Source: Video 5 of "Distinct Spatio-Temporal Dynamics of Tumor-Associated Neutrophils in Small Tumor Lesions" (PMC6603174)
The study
The authors inject mouse oropharyngeal carcinoma cells (MOPC-EGFP) into the ear skin of living, anaesthetised mice with fluorescent neutrophils, film the lesions by intravital two-photon microscopy, and test what the chemokine receptor CXCR2 does in neutrophil behaviour.

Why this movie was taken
It belongs to the CXCR2-blockade experiments. A Catchup IVM-red mouse given the oral CXCR2 antagonist AZD5069, starting 12 h before tumor cell injection, is imaged on the day of injection (day 0) through intact skin of the outer dorsal ear. Red: neutrophils (tdTomato), which look magenta where red and blue overlap; epidermis can also be weakly red. Green: tumor cells. White: collagen (second harmonic signal). Blue: Qtracker 655, injected intravenously to label blood vessels. Single panel, maximum-intensity projection of a 3D stack; axes in µm, field roughly 580 µm wide. The printed clock (h:min:s since acquisition began) runs from 0:00:00 to 1:47:20, about 40 s per frame; the legend instead states 3 frames per minute. Fast-flowing cells may not be resolved.

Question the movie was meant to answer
Under CXCR2 blockade, where are neutrophils relative to vessels and tumor cells, and how do they move over time?

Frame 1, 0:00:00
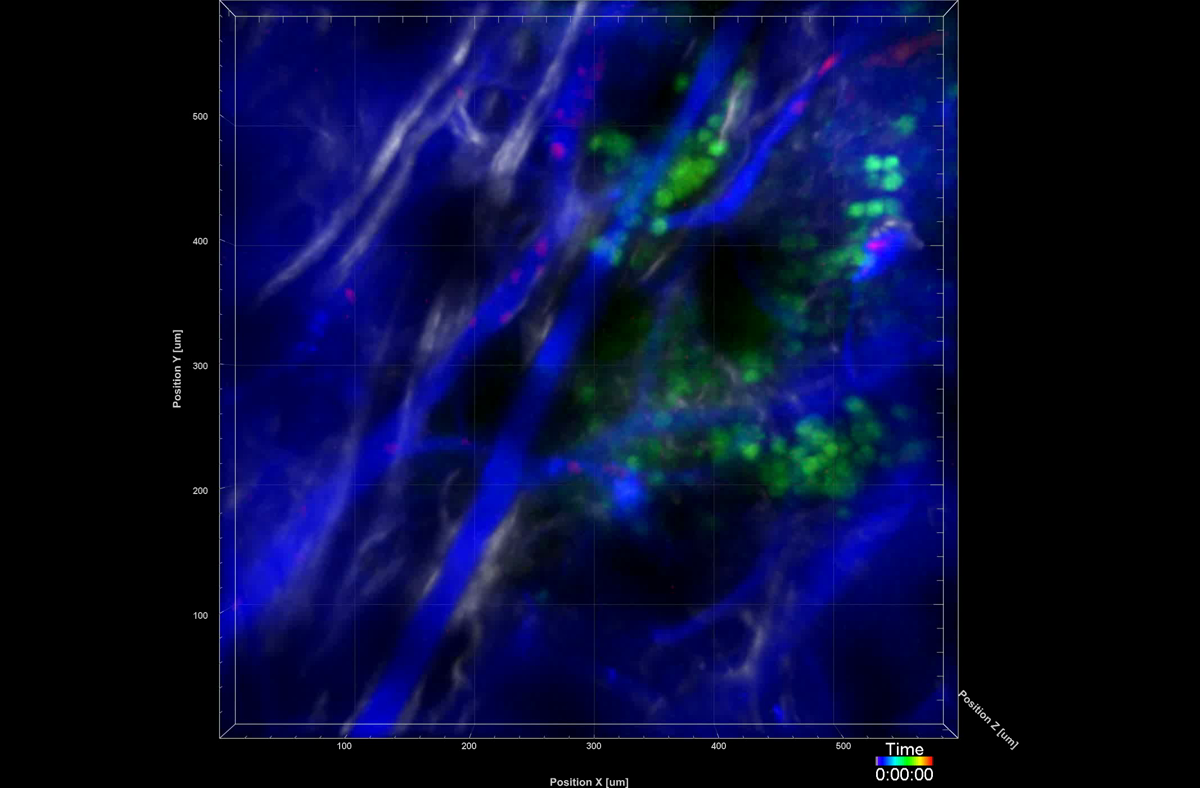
Ear dermis here is a collagen scaffold threaded by blood vessels, into which carcinoma cells were injected earlier the same day. The tumor cells are still rounded and lie in loose clumps between and beside vessels, as expected of a fresh deposit that has not yet built tissue. Injection wounds the skin as well as delivering tumor cells. In inflamed skin generally, such damage makes resident cells release CXCR2 ligands such as CXCL1 and CXCL2. In inflamed muscle venules, CXCL1 supports neutrophil adhesion and crawling, CXCL2 supports crossing of the endothelium, and mice lacking CXCR2 fail to recruit neutrophils into the tissue (PMC6303217). AZD5069 blocks that receptor, so the movie probes which of these steps still work without it.

At the start, neutrophils are few, and most overlap or border Qtracker-filled vessels. Several are strung along one vessel, probably a venule, while the wide, straight vessel beside it carries almost none. Two lie on a curved vessel bordering the tumor and one on a small branch near tumor cells, but the clumps themselves are nearly free of neutrophils. A bright patch in a short vessel segment beside the far tumor cluster lies against grains that shine in every channel, so it may not be a neutrophil. The pattern fits poor exit from blood under blockade, but early timing could explain it too, and this movie has no untreated control. Because depth is projected flat, overlap cannot prove that a cell is inside a vessel; whether it moves along the vessel or leaves it will be more telling.

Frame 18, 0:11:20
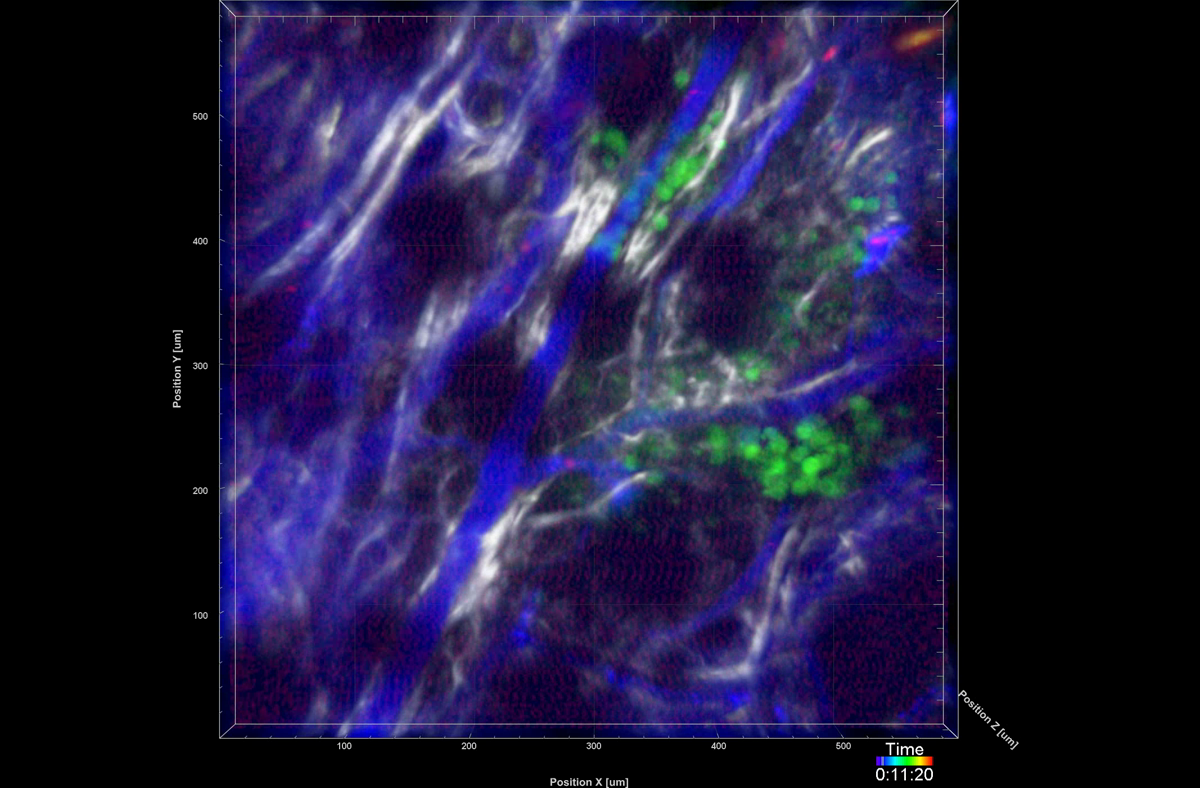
Neutrophils split into two behaviours: a mobile group tied to the venule and a few cells that hold their place. Along the venule, the string of neutrophils is rearranged every time it is seen, yet it stays within the vessel's outline. This turnover suggests cells rolling or crawling on the endothelium, or being replaced by new arrivals, though individuals cannot be matched reliably. By contrast, a neutrophil on the small branch near the tumor cells stays put for all 11 minutes, as does one on the curved vessel bordering the tumor. Both are probably arrested, so at least some adhesion appears to survive CXCR2 blockade, perhaps through selectins and integrins engaged by other signals. A second neutrophil on the curved vessel creeps roughly 30 µm along the wall toward its fixed neighbour in the first 6 minutes, until the two can no longer be told apart, so crawling also seems to persist.

No neutrophil stream enters the tumor clumps, whose rounded cells also stay in place. The sharper collagen and the loss of some tumor cells from view probably reflect a focal shift, and the added noise makes the fainter venule neutrophils poor evidence of departure.

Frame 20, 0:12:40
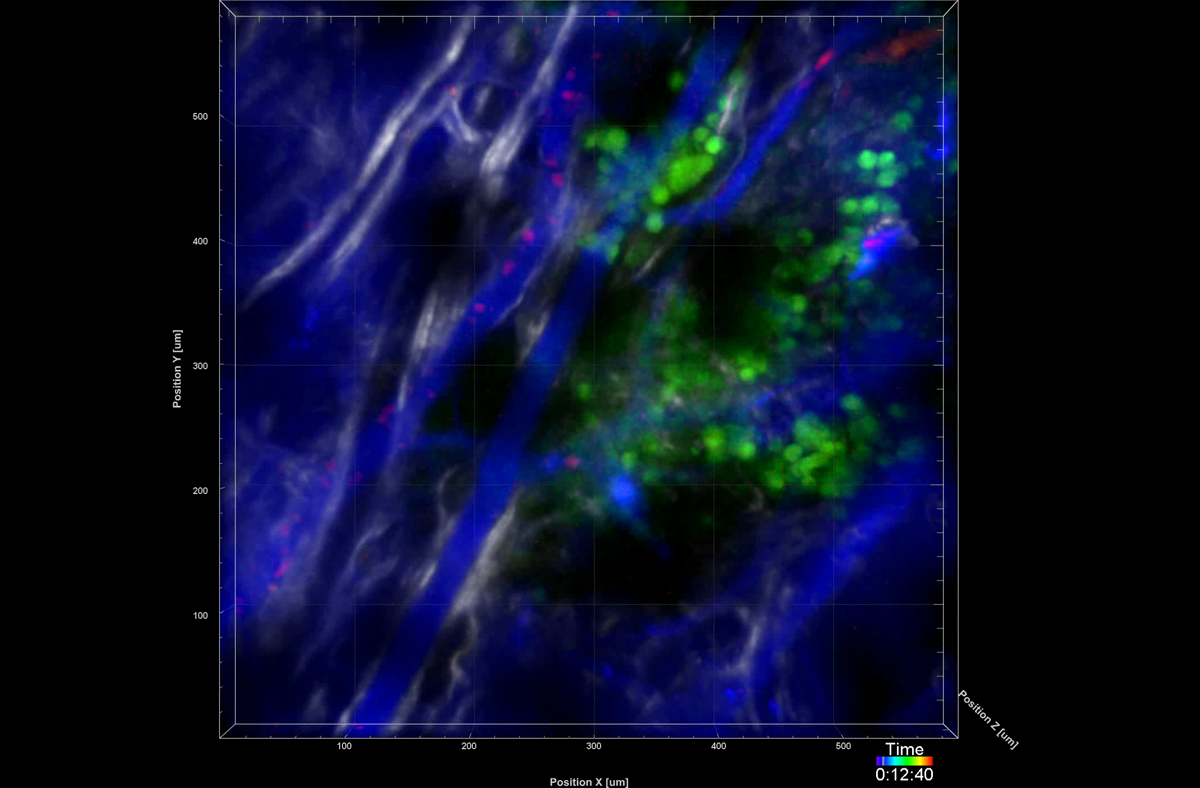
Neutrophils remain concentrated along the venule under CXCR2 blockade, and the tumor deposit stays almost free of them. The whole scene changes within one 40 s step, with collagen dimming as scores of tumor cells reappear together. That is a return of focus to the tumor layer, not growth or recruitment. It supports the earlier reading that the cells lost from view had not left.

With that layer back in view, rounded tumor cells lie scattered well beyond the main clumps, and almost no neutrophils are among them. Small, round neutrophils again line the venule over several hundred micrometres, while the wide vessel carries almost none. This selectivity probably reflects an activated venular endothelium that can still slow or hold leukocytes when CXCR2 is blocked.

The neutrophils on the small branch and on the curved vessel bordering the tumor still hold their places, strengthening the case for arrest. No exit from a vessel is visible, but this interval is too short to show that exit is blocked.

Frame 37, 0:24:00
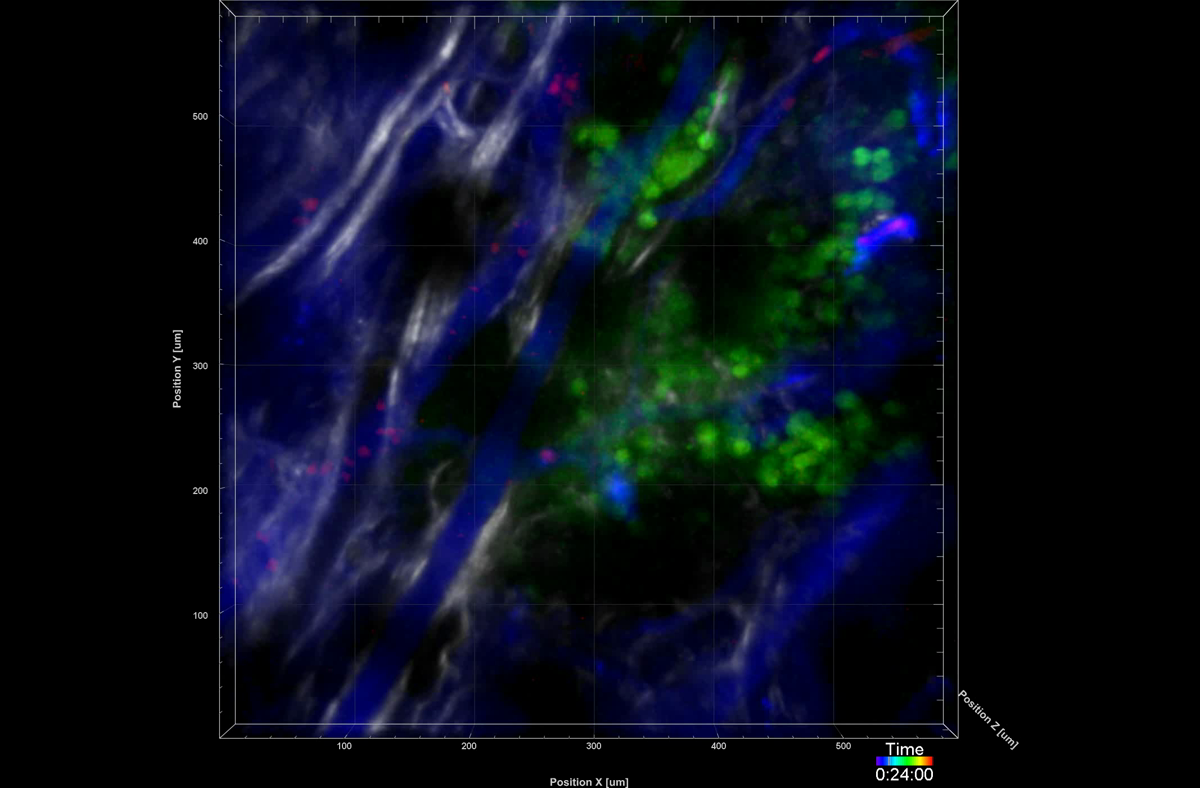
Under CXCR2 blockade, neutrophils continue to interact dynamically with vessels while the tumor clumps stay almost empty. Along the venule, the string keeps changing: neutrophils thin out in its middle, and several gather at its upstream or downstream end by 0:24:00. One mid-venule neutrophil is an exception, found within about 10 µm of the same place from 0:14:40 onward, so firm holding on this wall is possible.

Beyond the curved vessel bordering the tumor, a vessel arch fills with Qtracker abruptly, its far limb at 0:16:00 and its apex 40 s later, while tumor cells keep their brightness. Blood has probably re-entered a stalled loop, since a focal shift would have changed the tumor as well. A neutrophil appears on the curved vessel at 0:16:40, perhaps carried in by that flow. It creeps about 25 µm along the wall toward its fixed neighbour, then starts back by 0:24:00, a pace and reversal that suit crawling rather than free flow.

The neutrophil on the small branch near the tumor, which I called arrested, is displaced toward the wide vessel after a second cell briefly appears beside it, so it either crawled or was replaced. A few neutrophils now lie outside the venule's outline, but no exit was seen, and they may occupy another, blurred vessel.

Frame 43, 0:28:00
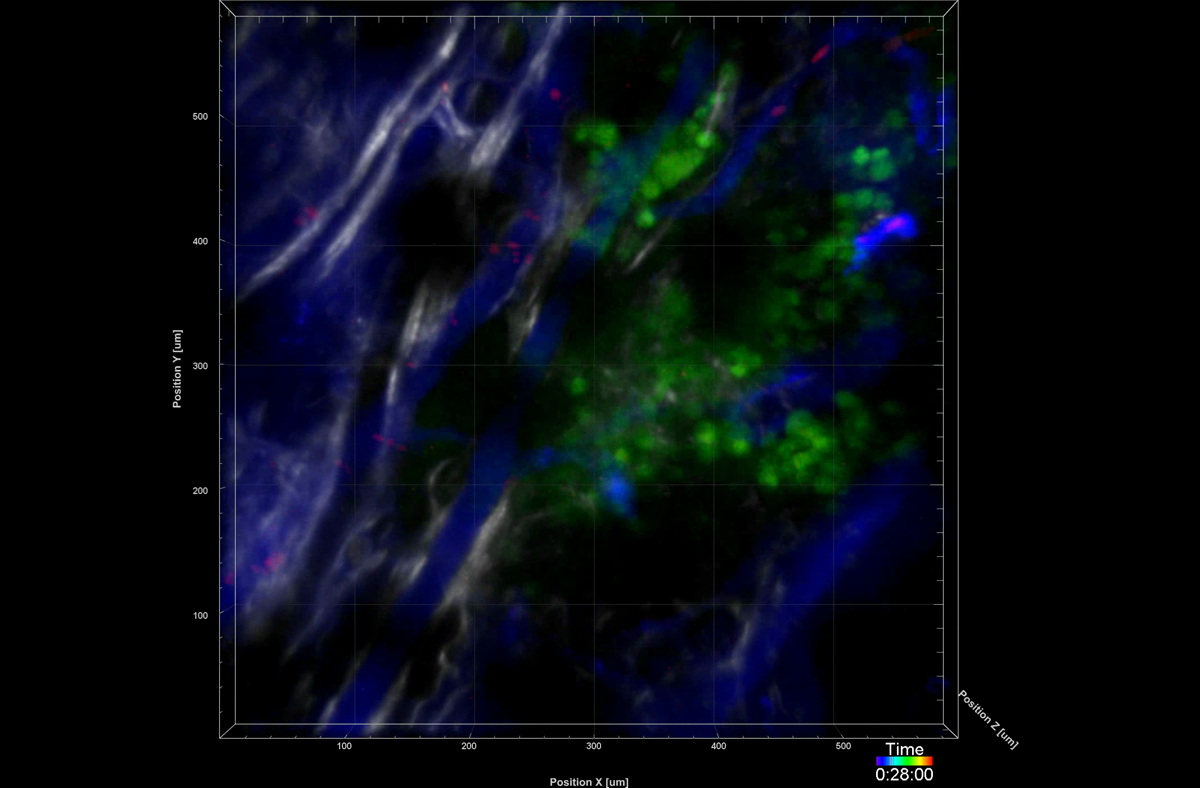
Neutrophils show two modes of vessel contact under CXCR2 blockade: rapid turnover of most cells in the venule, and slow crawling or arrest elsewhere. Most of the venule's pattern does not last one 40 s step, whereas crawling cells would usually stay traceable. That favours rolling, which in venules generally depends on selectins rather than CXCR2. The rows of small dots, tinier than the settled cells, may be single rolling neutrophils caught several times as the stack was scanned, so my earlier strings probably overcount them. The mid-venule neutrophil noted earlier still holds its place, so the two modes coexist in one vessel.

On the vessel bordering the tumor, the neutrophil that turned back creeps about 10 µm along the wall, away from its fixed neighbour, then halts by 0:26:00. Such crawling is usually Mac-1 integrin-dependent (PMC3603207).

The neutrophil on the small branch is gone by 0:24:40, so its arrest was reversible; it probably detached into flow. No neutrophils settle among the tumor cells. Patchy Qtracker dimming in the wide vessel more likely reflects tissue drift than lost perfusion.

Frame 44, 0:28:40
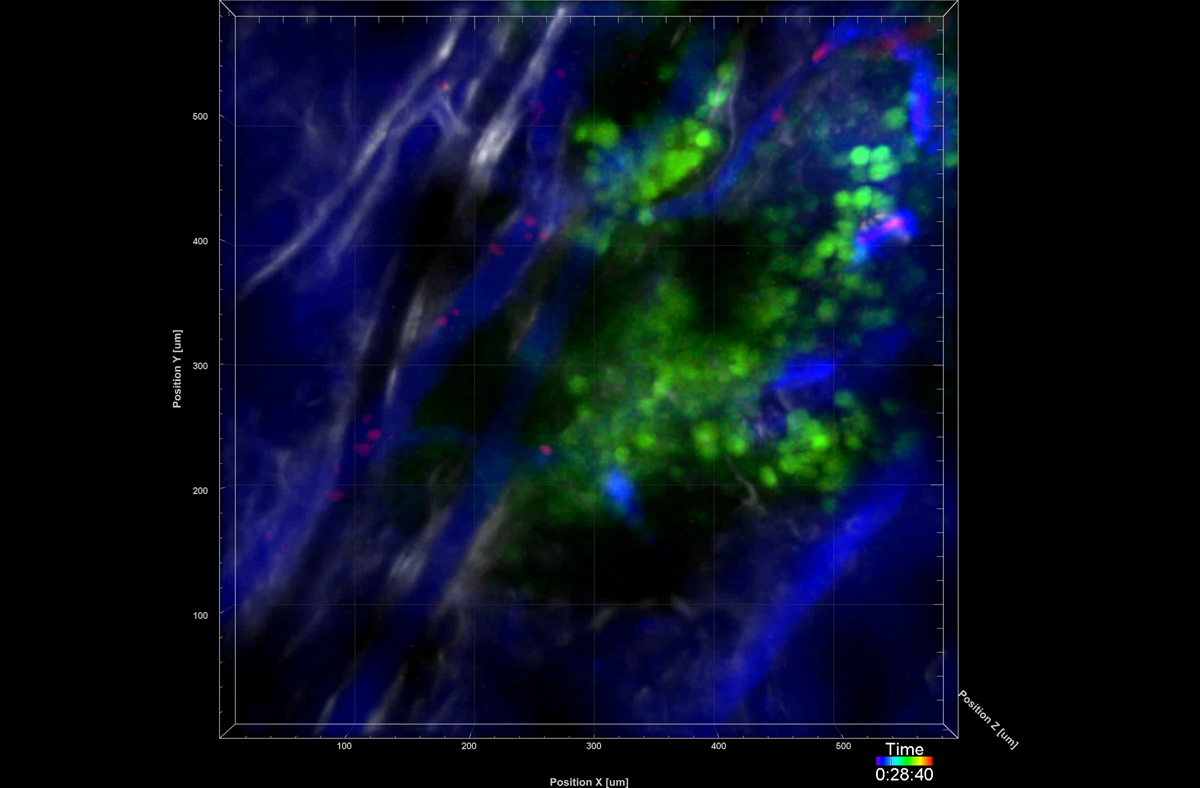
Neutrophils keep exchanging along the venule under CXCR2 blockade, and none settles among the tumor cells. Within 40 s most of the venule's pattern of small, round neutrophils is replaced by a new one with small groups at several points along its length. Individuals mostly cannot be matched, as expected if cells roll or arrive and leave between scans; only the held mid-venule neutrophil is still recognisable.

A neutrophil now occupies the small branch near the tumor, empty at 0:28:00. Since the earlier occupant had left, this branch may be a recurrent stopping place, perhaps through local endothelial activation or a narrow lumen, though one visit does not show adhesion. On the vessel bordering the tumor, both neutrophils hold their places to within a few micrometres, the lower one looking rounder.

Tumor cells and several Qtracker-filled segments sharpen or brighten together, indicating a focal shift. This differs from the arch filling at 0:16:00, when tumor signal stayed steady, so that reopening still stands.

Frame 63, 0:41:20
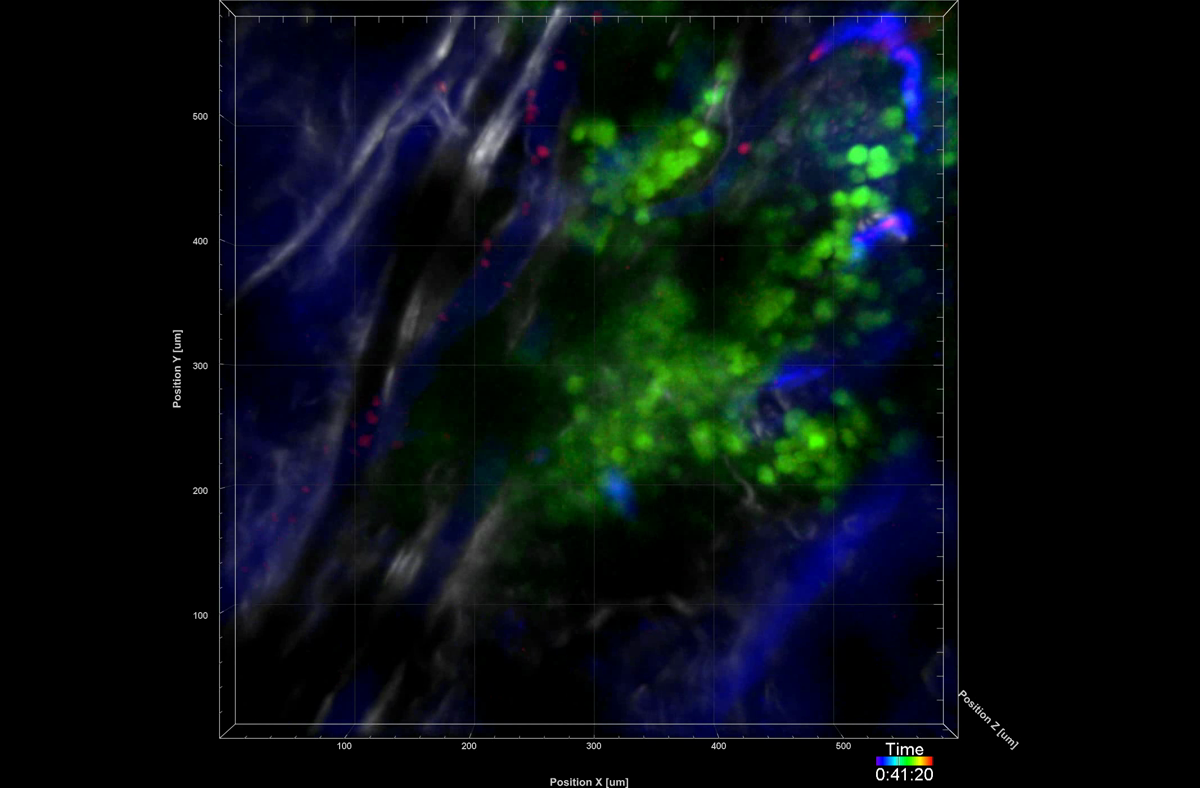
Under CXCR2 blockade, the neutrophil on the vessel bordering the tumor switches from arrest back to crawling. It holds its place to within a few micrometres until 0:37:20, then is displaced about 25 µm by 0:39:20 and another 8-10 µm by 0:41:20, continuing away from its still-fixed neighbour and rounding up. It advances by no more than about 11 µm per 40 s frame, so this is a crawl rather than detachment and re-arrest, and the stop-and-go suggests integrin contacts being released and remade. The cell now seems to lie outside the vessel only because Qtracker there has dimmed; it sits on the vessel's earlier course, so this is not evidence of exit.

The small branch is empty again by 0:29:20, making that visit a brief stop or passage. Venule neutrophils come in waves, abundant at 0:34:40 but sparse at 0:37:20, as expected of rolling cells. None settles among the largely unchanged tumor cells.

The wide vessel dims while the distant vessel arch brightens, arguing against general tracer clearance; a depth shift or changed local perfusion remains possible.

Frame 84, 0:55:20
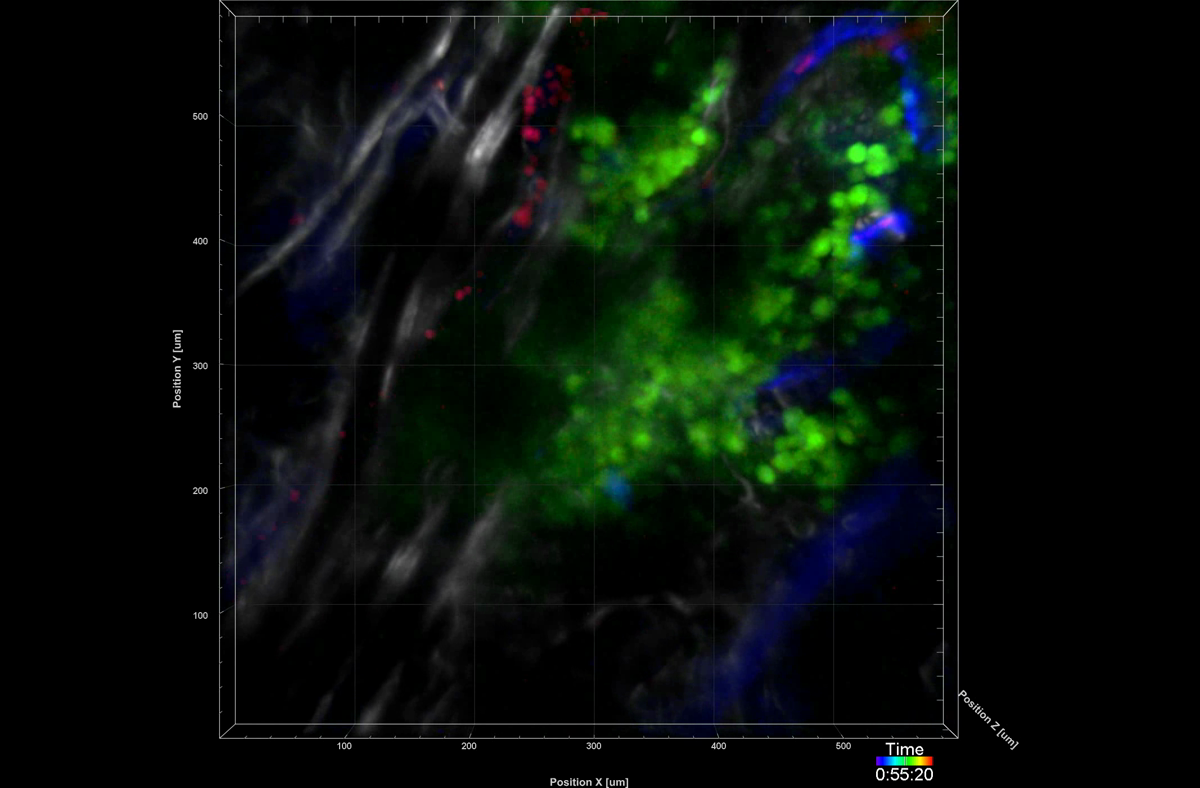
Neutrophils build up at one end of the venule under CXCR2 blockade. They recur there through 0:50:40, are fewer at 0:53:20, and at 0:54:40 a string marks much of the rest of the vessel. Only 40 s later they pack a stretch of roughly 120 µm at that end while few remain further along. That sudden switch suggests a burst of rolling or slowed cells, though stable adhesion is unproven and repeat imaging of single cells may inflate it.

On the vessel bordering the tumor, the crawler travels about another 40 µm by 0:44:00, some 16 µm/min, and is lost after 0:44:40, perhaps into flow or out of focus. Its formerly fixed neighbour now creeps 10-15 µm the same way, mostly after 0:52:00. Qtracker later marks more of this vessel, supporting crawling on its wall rather than exit. None settles among the tumor cells.

The bright patch beside the far tumor cluster keeps its shape but has lost nearly a third of its neutrophil-channel excess since 0:40:00, while the crawling neutrophils have not, so I do not count it as an arrested cell.

Qtracker fades steadily in the wide vessel and venule while tumor and collagen stay unchanged. I now favour clearance from flowing blood, with tracer probably retained in sluggish small vessels.

